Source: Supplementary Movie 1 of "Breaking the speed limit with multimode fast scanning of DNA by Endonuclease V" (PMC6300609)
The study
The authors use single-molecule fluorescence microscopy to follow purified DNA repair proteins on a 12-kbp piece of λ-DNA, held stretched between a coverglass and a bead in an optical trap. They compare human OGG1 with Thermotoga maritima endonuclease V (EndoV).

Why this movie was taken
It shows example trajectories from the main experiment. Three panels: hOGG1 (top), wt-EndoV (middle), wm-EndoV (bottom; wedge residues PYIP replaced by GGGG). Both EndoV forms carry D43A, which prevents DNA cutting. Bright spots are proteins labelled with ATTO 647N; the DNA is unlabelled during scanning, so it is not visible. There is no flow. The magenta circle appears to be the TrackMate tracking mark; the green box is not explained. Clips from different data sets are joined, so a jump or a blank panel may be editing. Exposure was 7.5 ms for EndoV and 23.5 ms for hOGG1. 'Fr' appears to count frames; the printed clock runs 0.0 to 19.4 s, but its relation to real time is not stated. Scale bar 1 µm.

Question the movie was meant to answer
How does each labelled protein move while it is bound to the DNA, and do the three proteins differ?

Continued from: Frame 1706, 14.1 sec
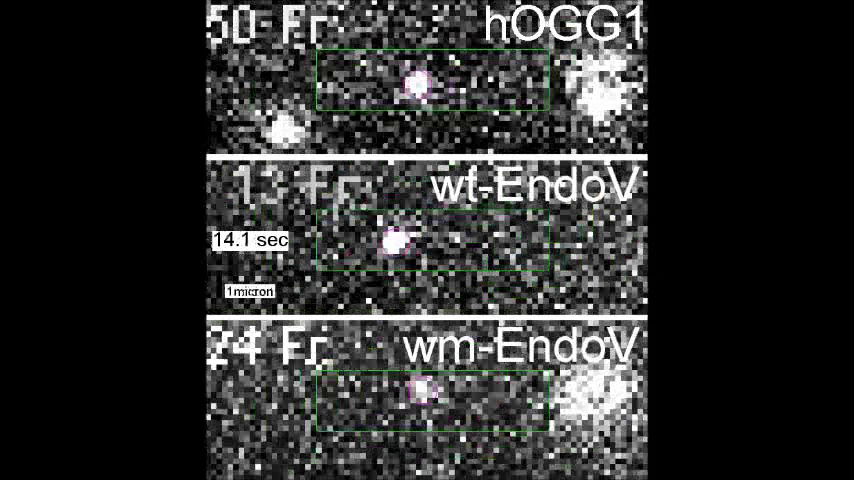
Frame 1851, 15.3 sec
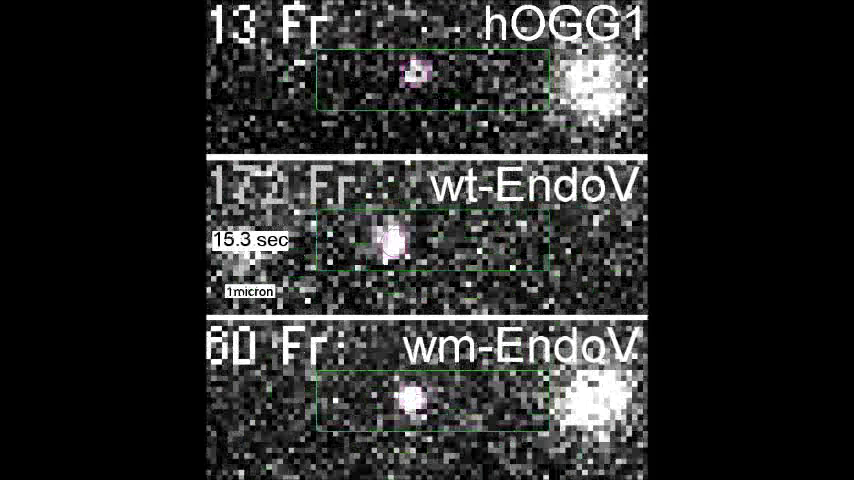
Two wm-EndoV spots share a line but behave differently. From soon after count 1, one mutant moves from the middle of the segment about 1.5 µm one way in 0.3 s, while a dimmer one about 1-2 µm away stays within roughly 0.15 µm for some 0.4 s. By count 54 they are about 2 µm apart. The dim one is faint from near the start of the clip, so no capture is seen; it could be slow on the DNA or stuck beneath it. Hazy signal at the other end of the segment at count 27 fits unbound protein. The next mutant moves about 1.3 µm one way in 0.4 s.

wt-EndoV switches clearly: within 0.5 s it runs about 1.1 µm, 1.5 µm back and 1.4 µm out again, then for roughly 0.7 s it mostly jitters within about 0.4 µm. The later phase is a slow, local search rather than a full stop.

hOGG1 reverses by 0.2-0.6 µm. At count 68 its signal is dim and smeared along the DNA, probably motion within one 23.5 ms exposure. Its successor shifts only 0.1 µm in 0.2 s.

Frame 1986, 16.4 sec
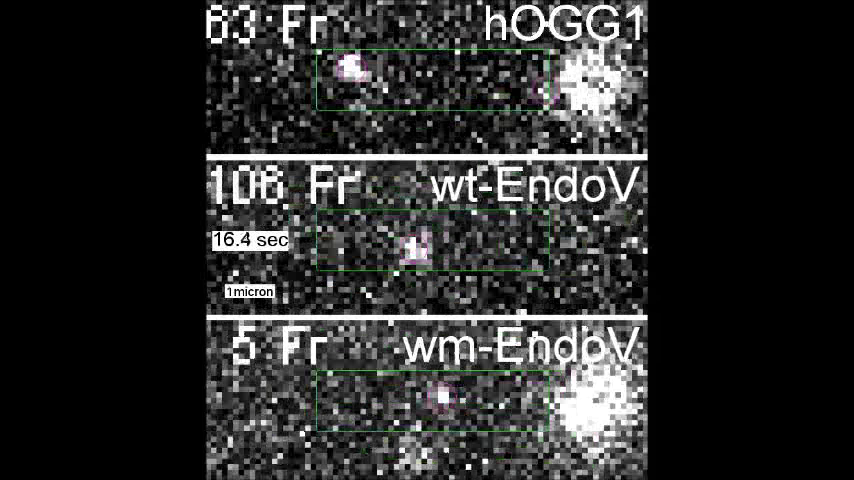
HOGG1 is now the most mobile of the three, which again shows that one protein's molecules vary too widely to rank the proteins. The molecule that had barely shifted earlier moves about 0.85 µm one way in 0.4 s, returns nearly as far in 0.2 s, then travels some 1.2 µm (roughly 4 kbp) in 0.35 s before shifting only 0.1 µm. Unbiased thermal diffusion explains this reversal. Marks appear beside the bright patch without a distinct spot, so they do not establish a second hOGG1.

wt-EndoV stays near one stretch until its clip ends; its successor moves 0.2-0.6 µm with reversals, a steady local search without a clear stop. One wm-EndoV shifts 0.3 µm in 0.2 s and another under 0.1 µm in 0.17 s between the views compared, so slow stretches may again occur without the wedge, although hazy signal around these mutants makes their positions less secure. Count 5 is another molecule.

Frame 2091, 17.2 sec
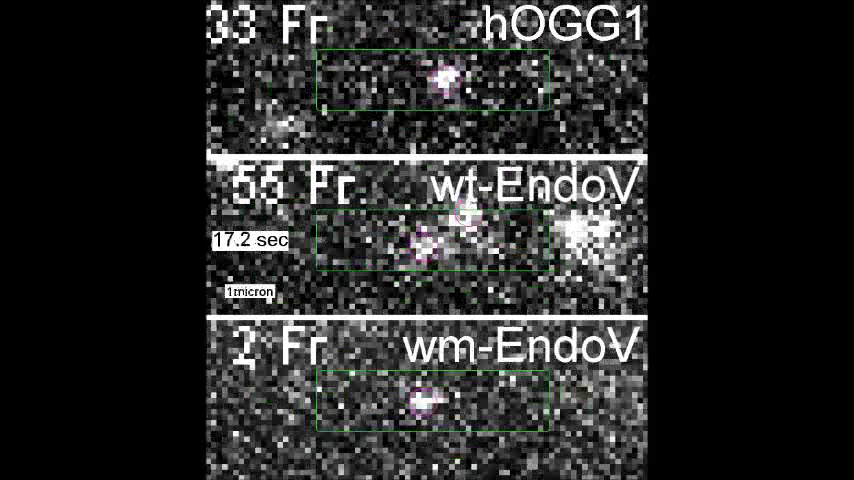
A tracked wm-EndoV drifts along the DNA while other signal comes and goes around it. It is alone at count 7; a dimmer spot lies about 1.4 µm away at count 25, another about 0.7 µm away and off the line at count 29, none on the line at count 34, one about 2.3 µm away at count 43, and none at count 47. Such scattered, single-view appearances fit unbound mutants passing or touching the DNA better than one partner sliding away from the first, so no stable second binding is shown. An earlier mutant drifted 0.8 µm one way in 0.3 s.

A new hOGG1 moves about 1.1 µm in 0.16 s, then ranges over about 0.9 µm for 0.6 s with small reversals: a local search rather than a stop.

The earlier wt-EndoV runs about 1.4 µm in 0.3 s before its clip ends. The new one shows no net shift for 0.14 s, moves about 1 µm in 0.16 s, then turns back about 0.4 µm. A brighter spot appears about 0.6 µm off its line at count 55, too far to be sliding on this DNA, and is probably unbound protein.

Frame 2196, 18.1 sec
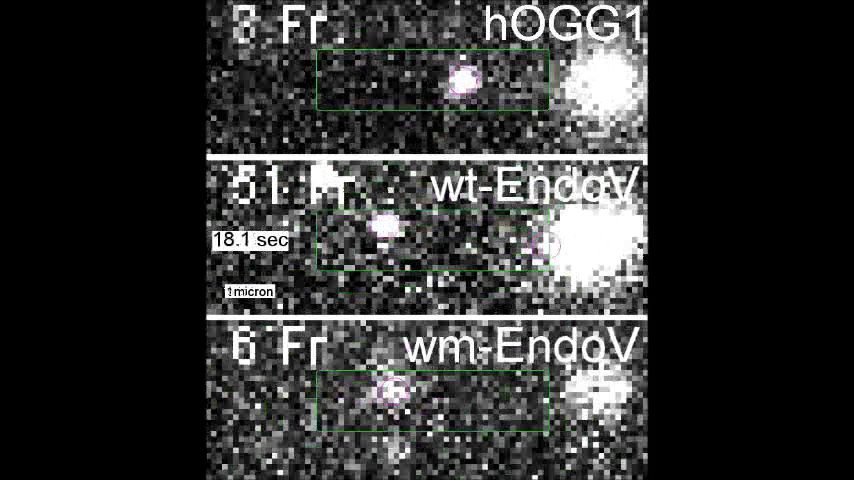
One wm-EndoV holds nearly still, adding support for stops that do not need the PYIP wedge. It stays within 0.1 µm for 0.4 s, counts 2 to about 53, and dims before its clip ends, so bleaching and release cannot be told apart. The next shifts about 0.3 µm or less for some 0.25 s. A neighbour appears beside it at count 41, about 0.5 µm off its line, and is probably unbound mutant protein. The hazy molecule at count 6 is another trajectory.

wt-EndoV stays mobile, moving 0.3 µm, then about 0.9 µm back in 0.14 s, then 0.3 µm forward. Its bright off-line neighbour was gone within 0.2 s, fitting a passing protein. The successor first moves about 0.9 µm along the DNA in under 0.1 s, then stays within about 0.2 µm for 0.3 s, so it was sliding or hopping just before it was held; tight DNA contact is likely, transient glass contact possible. The mark at the probable bead's rim is not clear evidence of another bound protein.

hOGG1 reverses by 0.25 µm, then moves about 0.8 µm one way in 0.3 s before an edit. Its successor barely shifts.

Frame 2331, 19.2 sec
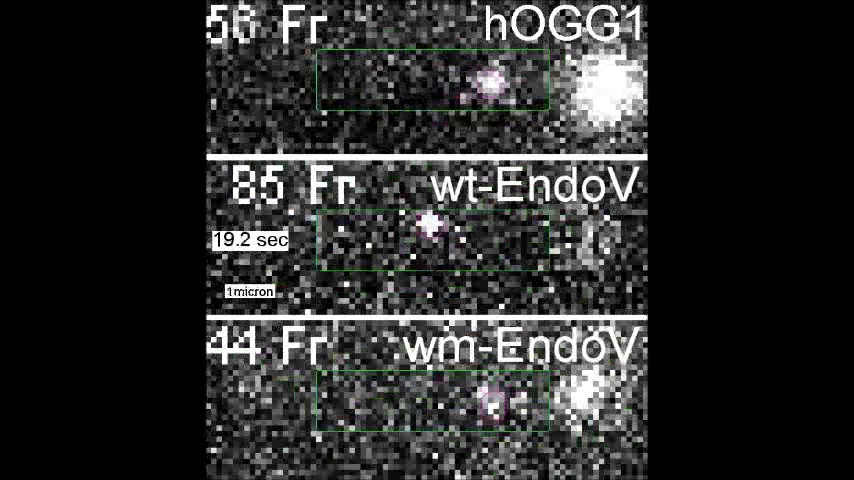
Both EndoV forms show how sharply mobility can change within one encounter. The wt-EndoV molecule that had been still stays within about 0.2 µm until count 87 (about 0.55 s in all), then moves roughly 0.8 µm along the DNA in under 0.1 s. Permanent sticking to glass is therefore ruled out; release from a reversible tight contact fits better. A second spot at count 100 lies about 0.85 µm off its line, so it is probably unbound protein. The successor is mobile, reversing over about 1 µm.

Two wm-EndoV molecules shift only 0.2-0.3 µm between the views compared. In the third clip, one mutant runs about 1.9 µm (roughly 6 kbp) in 0.17 s, passing through intermediate positions on the same line and dimming on the way, so this is probably a single molecule rather than one lost and another captured. Sliding along the helix alone is unlikely to be that fast, and hopping probably contributed.

hOGG1 stays nearly still until about 18.5 s, moves 1.1 µm out in 0.3 s, returns 1.3 µm, and later moves 0.75 µm out again, as thermal diffusion predicts.

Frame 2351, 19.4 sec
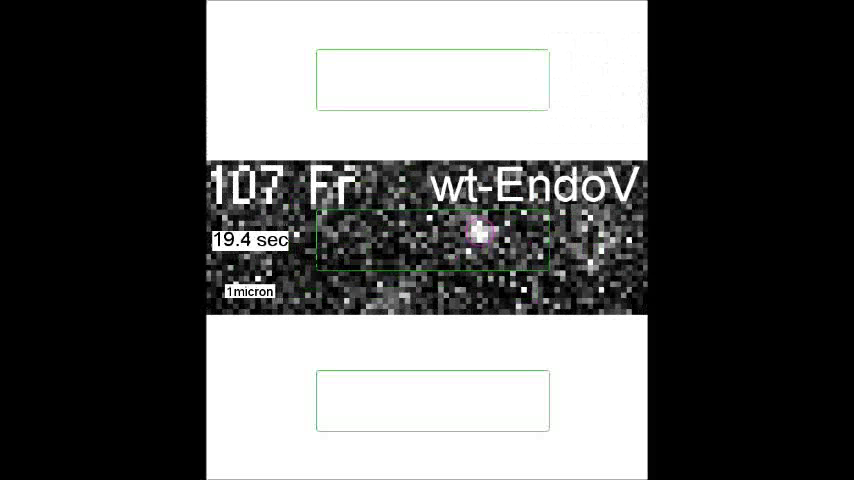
The wt-EndoV molecule, already mobile, makes a fast burst. It steps back about 0.4 µm in four exposures, reverses, and travels some 1.2 µm (roughly 3.5 kbp) in the next nine (68 ms), then slows to 0.25 µm over nine more. Such a burst is hard to achieve by helix-following sliding alone, so hopping may contribute, although one fast run could be chance.

hOGG1 moves about 0.65 µm one way in 0.12 s, in successive shifts of 0.2-0.3 µm, as ordinary sliding could produce. Hazy signal appears near the far end of the segment in both panels; the wt-EndoV haze is gone within 30 ms, so it is probably unbound protein.

The wm-EndoV and then hOGG1 panels go blank, which are edits, not release. Overall, all three proteins show fast motion and slow stretches; the wedge is not strictly required for either, and whether it changes their frequency needs many more trajectories.

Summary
Repair enzymes find rare damaged bases by binding DNA and scanning it with thermal motion, without ATP. In this movie, ATTO 647N-labelled hOGG1, wt-EndoV and wm-EndoV move back and forth along the axis of the unseen DNA. Reversals without flow fit one-dimensional diffusion. Off-line spots that stay fixed (9.1-10.7 and 14.0-14.1 s) argue against stage drift.

All three proteins vary in mobility. One hOGG1 stays within 0.1 µm from about 0.8 to 3.5 s, then moves 0.8 µm in 0.15 s; another covers 1.4 µm in 0.28 s (by 12.2 s). wt-EndoV molecules stop for about 1.6 s (from 0.0 s), 0.9 s (3.3-4.2 s), 0.85 s (12.7-13.5 s) and 0.55 s (17.9-18.4 s), and each then moves again; another travels 1.2 µm in about 68 ms by 19.4 s. wm-EndoV stays within 0.2 µm for 0.5 s before 5.3 s and within 0.1 µm for 0.4 s after 17.2 s, but other mutants shift 1.3 µm in 0.1 s (by 12.8 s) and 1.9 µm in 0.17 s (by 19.2 s). Extra mutant spots at 12.2 and 17.2 s are too brief to be called bound. Clip edits hide most dissociation or bleaching.

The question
The movie answers this partly. It clearly shows how the proteins move: each diffuses in both directions along the DNA, with fast excursions and reversible slow states (hOGG1 at 2.3-5.3 and 12.2 s; wt-EndoV at 2.3-5.3, 12.8-14.0 and 19.2-19.4 s; wm-EndoV at 5.3, 12.8, 18.1 and 19.2 s). Whether they differ is only hinted at. Over all clips, steps above 0.4 µm in 33 ms make up about 2% for hOGG1 but 6-7% for both EndoV forms, so EndoV seems faster, though exposures differ. Slow stretches fill roughly a third of the time for hOGG1 and wt-EndoV and about 15% for wm-EndoV, but these are chosen examples and the uncertainties overlap. The longest mutant clip lasts about 1.2 s against 2.4 s for wt-EndoV at the same exposure, which may mean a weaker hold. A later study from this work reports two distinct scanning modes for hOGG1 and EndoV, EndoV covering DNA several times faster than hOGG1, and wedge removal raising efficiency while lowering repeat checking (PMC8282808). The movie fits this but cannot establish it. The slow mutants show that the wedge is not needed for every stop.

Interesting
1. One hOGG1 stops for about 2.8 s, then leaves. This could be recognition of oxidised guanine or another special site, or temporary contact with glass. The stop is fairly certain; its cause is a guess. Mapping stops on DNA with 8-oxoguanine at known positions, and on repaired DNA, would test it.

2. The fastest EndoV bursts, with and without the wedge, imply roughly 8-11 µm²/s if taken alone. Calculated limits for helix-following sliding are 0.5-0.8 µm²/s for two other small repair proteins (PMC8282808), so hopping is plausible, but these steps are selected extremes. Measuring diffusion at several salt concentrations would help: salt should speed hopping but barely affect sliding.

3. wt-EndoV stops in three different clips (before 1.6 s, near 11 s, and 12.7-13.5 s) at the same place in the field, within about 0.05 µm. If these clips show one DNA, a damaged or unusual site could hold successive molecules; a sticky spot on the glass, or chance, would look the same. Confidence is low because the clips may show different DNAs. Repeating the scan on one DNA with a marked inosine would test it.

